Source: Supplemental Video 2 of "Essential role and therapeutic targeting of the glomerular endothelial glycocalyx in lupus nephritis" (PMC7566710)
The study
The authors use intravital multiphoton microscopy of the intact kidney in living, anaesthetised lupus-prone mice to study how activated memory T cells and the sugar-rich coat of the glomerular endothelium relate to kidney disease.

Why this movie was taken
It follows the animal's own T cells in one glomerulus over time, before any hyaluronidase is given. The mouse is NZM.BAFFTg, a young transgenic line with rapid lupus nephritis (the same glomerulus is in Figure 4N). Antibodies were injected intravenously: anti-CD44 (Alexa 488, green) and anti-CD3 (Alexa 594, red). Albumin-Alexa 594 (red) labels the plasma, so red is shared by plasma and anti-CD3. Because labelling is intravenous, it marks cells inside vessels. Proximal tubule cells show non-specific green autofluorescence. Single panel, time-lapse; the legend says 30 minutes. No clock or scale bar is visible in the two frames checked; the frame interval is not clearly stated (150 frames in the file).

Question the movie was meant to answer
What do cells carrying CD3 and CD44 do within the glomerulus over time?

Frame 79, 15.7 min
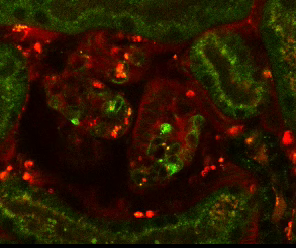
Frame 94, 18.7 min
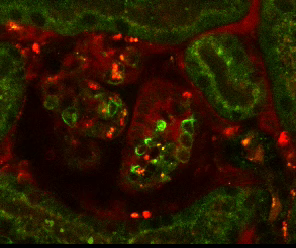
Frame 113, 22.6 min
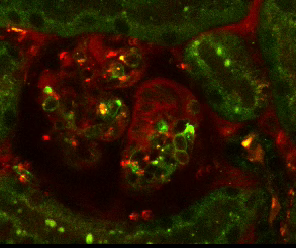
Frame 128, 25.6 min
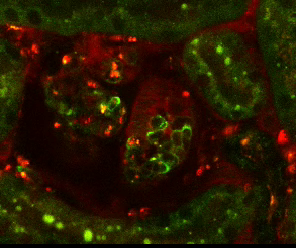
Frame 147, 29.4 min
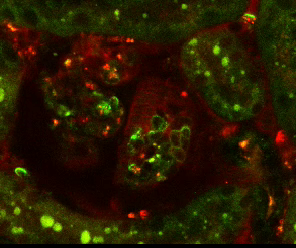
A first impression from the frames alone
Capillary loops fill with a close-packed mosaic of leukocytes and lose plasma within half an hour. Frames: the lower half contains plasma plus scattered clumps at the start, but from about 16.5 min dark and CD44-rimmed bodies abut there and the plasma signal falls to about half that of the upper part, which stays streaked. By 25 to 29 min the rims form a net with shared borders. Established: endocapillary hypercellularity narrowing the lumen is a defining lesion of proliferative lupus nephritis, normally seen only in fixed biopsies. Inference: the movie may show such a segmental occlusion developing live. Whether the packing blocks flow, or failing flow lets cells settle, is open. Slow drift to a more cellular depth is the main alternative.

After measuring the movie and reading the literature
White cells appear to pack a kidney loop
In one capillary lobe of one living lupus mouse's kidney, a patch of white blood cells grew tighter and visible plasma there fell over about half an hour, but focus drift accounts for part of the change, only three added cells could be followed, and a halt in blood flow was not shown.

The test this claim most needs, repeated z-stacks of the same lobe, does not exist, and two available tests came out against a simple story: a count of dark bodies is nearly flat (12 to 15), and 22 of 24 frames displaced to another plane show more plasma than their neighbours. What follows rests on one lobe, in one plane, in one mouse.

Proliferative lupus nephritis crowds capillary loops with leukocytes, normally seen in fixed biopsies. Here the lower half of one lobe changes from plasma with a few CD44-ringed cells to a net of abutting dark bodies. The share of that area with plasma-level red falls from 0.89 to about 0.3, at three thresholds and against a second reference. It begins by about 5 min, not at 16.5 min.

Drift explains part of this. Another lobe leaves the section within 16 minutes, and the step at frame 83 brightens the upper lobe as the lower darkens. Plasma also falls along the displaced frames, but early and late ones are not the same plane. In favour of real change, a granule cluster stays in section over frames 11-125, and kymographs show three added bodies or fronts beside continuous residents. An oval cell pair holds over frames 36-100 but not during the first fall or after frame 100. I put real tightening with limited accumulation at about 50% and drift as main cause at about 40%.

Plasma loss is not specific: the left tuft dims as much, and the upper lobe is the exception. Flow was not shown to stop; the lower-left streak index recovers at the end and the control drifts. Recruitment from blood, cell type, cause and the direction between packing and flow are untested. Injected antibodies or prolonged scanning could be the trigger.

The only other time-lapse, after hyaluronidase, shows a more open lobe (0.67-0.78) but is not matched for depth and has no vehicle control. One of two z-stacks has similar dense clusters.

Figure 4M and 4N print the open and packed states of this lobe, as before and after labelling; the paper argues against clogging, though one legend notes a segment without flow. Only the time course between these states is left as new. Arrest and crawling of T cells in glomeruli is known, as are obstructed loops in fixed biopsies. My eight literature searches found no live record of a lupus loop filling. I therefore call it a possible new case of a known kind.

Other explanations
1) Slow drift to a more cellular depth explains most of it: about 40%. FOR: lower-left lobe leaves the section in 16 min, 22 of 24 displaced frames show more plasma, the 82-83 step, flat dark-body count. AGAINST: continuous resident bands and 3 added bodies; granule cluster retained.
2) Progressive labelling or clearer outlines of cells already present: about 10% as main cause. FOR: flat body count, early green rise. AGAINST: labelling reported as immediate; does not remove plasma.
These three sum to 100%. Separate question, trigger if accumulation is real: disease, injected anti-CD3/anti-CD44, or 30 min of scanning. Untested. Methods claim no injury only for one stack under 3 min. Figure 4Q shows few or no homed CD44+ cells in antibody-labelled C57BL/6 and young NZM WT (n = 3 mice each), which argues against antibody alone, but no control time-lapse was available.
Albumin clearance or bleaching explains field-wide dimming, not the mosaic. A primary fall in perfusion is not excluded.

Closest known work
Nearest: PMC7566710 (source, opened) prints the open and packed states of this lobe and reports migrating, homed cells. Left as new: only the time course between them.
PMC5821889 (passages opened): intravital glomerular CD4 T cells arrest (about 5 per glomerulus per hour, dwell about 4 min) or crawl in uninflamed mice. Same: intravascular arrest and crawling. Differs: single cells, no loop filling in passages read.
PMC9134083 (passages opened): neutrophil and monocyte retention in glomeruli of Lyn-deficient lupus mice. Differs: counts and dwell times, not packing.
PMC10909409 (passages opened): hyaluronidase or CD44 inhibition does not change glomerular monocyte/neutrophil trafficking; cites the source for T cells.
PMC8233400 (search abstract only): obstructed CD34+ capillaries in fixed biopsies. Same lesion class; not live.
PMC8395146, PMC8833245 (search openings only): leukocyte plugging or capillary obstruction in mouse brain.

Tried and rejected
Splicing or repeated frames: no sign. Green area and intensity as recruitment measure: early rise, then flat. Streak index and moving-residual autocorrelation: controls drifted or result unclear, so no stasis claim. Bottom-edge tracking for lobe shrinkage: no consistent trend. Dark-body detector: nearly flat, poor specificity. Displaced frames as a pseudo-stack: the planes do not match early to late. Video 3 after about frame 85 discarded because the field jumps.

